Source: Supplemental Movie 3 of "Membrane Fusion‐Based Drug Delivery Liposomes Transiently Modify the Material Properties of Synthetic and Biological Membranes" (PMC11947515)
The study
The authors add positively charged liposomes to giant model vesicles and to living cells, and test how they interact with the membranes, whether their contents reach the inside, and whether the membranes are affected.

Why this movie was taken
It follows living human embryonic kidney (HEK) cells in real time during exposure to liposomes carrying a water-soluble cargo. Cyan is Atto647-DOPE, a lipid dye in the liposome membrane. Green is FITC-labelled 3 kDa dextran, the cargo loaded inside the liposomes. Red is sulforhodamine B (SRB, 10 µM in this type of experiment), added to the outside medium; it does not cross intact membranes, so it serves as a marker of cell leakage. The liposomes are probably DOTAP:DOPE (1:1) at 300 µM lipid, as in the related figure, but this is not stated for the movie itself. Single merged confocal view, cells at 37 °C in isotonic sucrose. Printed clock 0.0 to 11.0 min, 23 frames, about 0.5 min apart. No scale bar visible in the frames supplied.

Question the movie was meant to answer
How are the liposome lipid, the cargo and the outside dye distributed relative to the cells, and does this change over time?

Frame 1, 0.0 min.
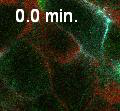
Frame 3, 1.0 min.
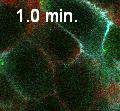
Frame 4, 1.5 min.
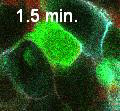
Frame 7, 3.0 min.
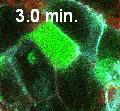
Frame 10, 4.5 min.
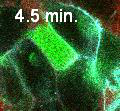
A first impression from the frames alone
Four separate dextran signals switch on in the same half minute. Seen: between 1.0 and 1.5 min FITC-dextran appears evenly in the central cell and also as a spot in the lower left cell, a strand at its upper margin and a rounded body to the right. Lipid dye also appears at the lower right in that interval, and the lower left cell's interior darkens around the spot. Independent fusion or endocytic events would not be expected to coincide. Inference: (a) one cell fired and the strand, spot and perhaps the body are its processes or out-of-plane parts; (b) a pulse of liposomes arrived; (c) the focal plane jumped, bringing already loaded material into view. The contact with the upper right cell stays nearly in place, which argues against a large lateral jump but not a z jump. Option (c) would weaken the claim of a burst lasting under 30 s.

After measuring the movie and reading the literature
Liposome cargo floods one cell within 30 seconds
In one cell of one movie, liposome cargo fills the cytoplasm and then the nucleus within about two 30-second frames, while a strand joined to it, a spot in the next cell and a separate lipid-rich body also light up; the paper plots this cell's filling but does not discuss the coincidence.

What could not be tested comes first: there is no z-stack, no timing below 30 s, no marker to trace cell processes and no second dextran movie. Everything here rests on one filling cell.

When liposomes meet this kidney cell, the cargo does not seep in. In one interval its cytoplasm goes from background to near plateau (22 to 203 display units). A strand, a spot in the lower left cell and a body at the right have their largest rise in the same interval (z 4.8 to 11). The first reader saw real changes, but "four separate signals" is too many: frame 4 holds three objects, with the strand continuous with the cell.

The main worry was a focus jump onto a cell already full. At frame 4 half of the cell, in one compact nucleus-sized area, lags at 0.79 of its frame 6 level while the rest is at 1.07; 5 of 5 later pairs show no such area. That is expected if 3 kDa dextran had just entered the cytoplasm and was still filling the nucleus. The red outline pattern is as similar across the step as across its neighbours (0.902 against 0.900 and 0.915), whereas a gross focus loss in Movie S2 drops the same measure from 0.956 to 0.476. Four of four neighbouring regions are unchanged. Against this, outlines sharpen slowly over frames 1 to 4, blue similarity is a little lower at the step, and small jumps were not tested.

The other sites are less secure. The spot fades while the cell stays bright, so a process of the cell that leaves focus, or a vacuole of its host, both remain open. The body was already brightening in lipid and dextran and shows no lag; it is probably a separate event. Other sites load at frames 6, 10 and 19. Two coincident events in a field chosen for its loading cell are weak evidence of coordination. The claimed darkening is absent.

Cause is untested. The cell's lipid shows no clear burst with its cargo (tip +22, +34, +12, +1; cap +10, +12, +14, +23), although massive fusion should add much membrane (inference). Prebound liposomes, a large cargo store or internal release could reconcile this.

The paper plots the filling and shows strand and spot in Figure 5C without comment; its "few seconds" is finer than the sampling. Sudden release bursts are known for siRNA lipopolyplexes (PMC4482072).

Deciding experiment: z-stacks every 1 to 2 s with a cytosolic marker in a minority of cells. If strand and spot carry the central cell's marker and the body does not, this reading holds; if loaded structures pre-exist in other planes, it fails.

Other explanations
1. Focus change revealing loaded material: about 5% for the central cell, about 25% for the spot, about 25% for the body. For: slow sharpening, same frame, no lag in the body. Against, for the central cell: nuclear deficit, stable red pattern, neighbours unchanged.

2. Pulse of liposomes as cause of the coincidence: about 15%. For: body lipid and dextran rise together and lipid rises from the start; liposomes were added just before imaging. Against: lipid at the central cell shows no burst at frame 4: tip +22, +34, +12, +1; upper right edge +24, +3, +8, +1. Its bottom cap is less clear-cut: +10, +12, +14, +23.

3. Gain or display change: under 2% (4 of 4 comparison regions).

4. Bulk medium through a pore: about 5%. SRB-channel signal in the nuclear area rises only 13 to 23, possibly colour bleed. Late medium is nearly dark in green, D about 20 to 28.

5. Release from an internal store with FITC unquenching: about 10%. Would explain cargo without a lipid burst. No bright puncta were seen before, weak evidence since FITC is dim in acid compartments (established).

6. Open bridge between central cell and body: under 10%. No link at 5 of 5 thresholds, but one could lie out of plane.

7. For the spot: a dextran-containing vacuole of the lower left cell, about 25%. For: weak lipid ring and separate object.

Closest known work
Nearest: PMC11947515 (source, opened): the same cell's step is reported and plotted. Left as new: the nuclear delay that supports real loading, the coincident strand, spot and body, and the lack of a lipid burst; all from one cell.

PMC4482072 (opened, passages): sudden release events in single cells given siRNA lipopolyplexes, 1.9 per thousand cells per minute in the early phase, with fast nuclear influx in some. Same: abrupt heterogeneous flooding. Differs: endosomal release, another carrier and cargo; coincidence in neighbours not seen in the passages read.

PMC6669649 (opened, passages): cationic fusogenic liposomes fuse with cells in 1 to 5 min. Differs: aromatic third component; no single-cell cargo step in the passages read.

PMC12312148 (opened, passages): phase behaviour of DOPE/DOTAP mixtures; nothing on single-cell timing found.

PMC5855568 (abstract opening only): composition rules for fusion.

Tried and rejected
- Gain change: rejected, 4 of 4 comparison regions.
- Spliced or repeated frame: red continues normally.
- Scan-line onset within frame 4: no edge (row ratios 0.96 to 1.13), so no finer timing.
- Darkening of the lower left cell: not found in raw green.
- Nuclear-type lag in the body: not found (1.06).
- S7: whole-field values only; a frame-wide jump near frame 91 (26.6 against about 7) and no dextran.
- Supplement figure images: not viewable.
- Literature: 7 searches, openly licensed abstracts only; no report of coincident cargo bursts found.
- Limit: colour compression spreads green by several pixels, so spot and strand intensities, and the thresholds joining the strand to the cell, are approximate.

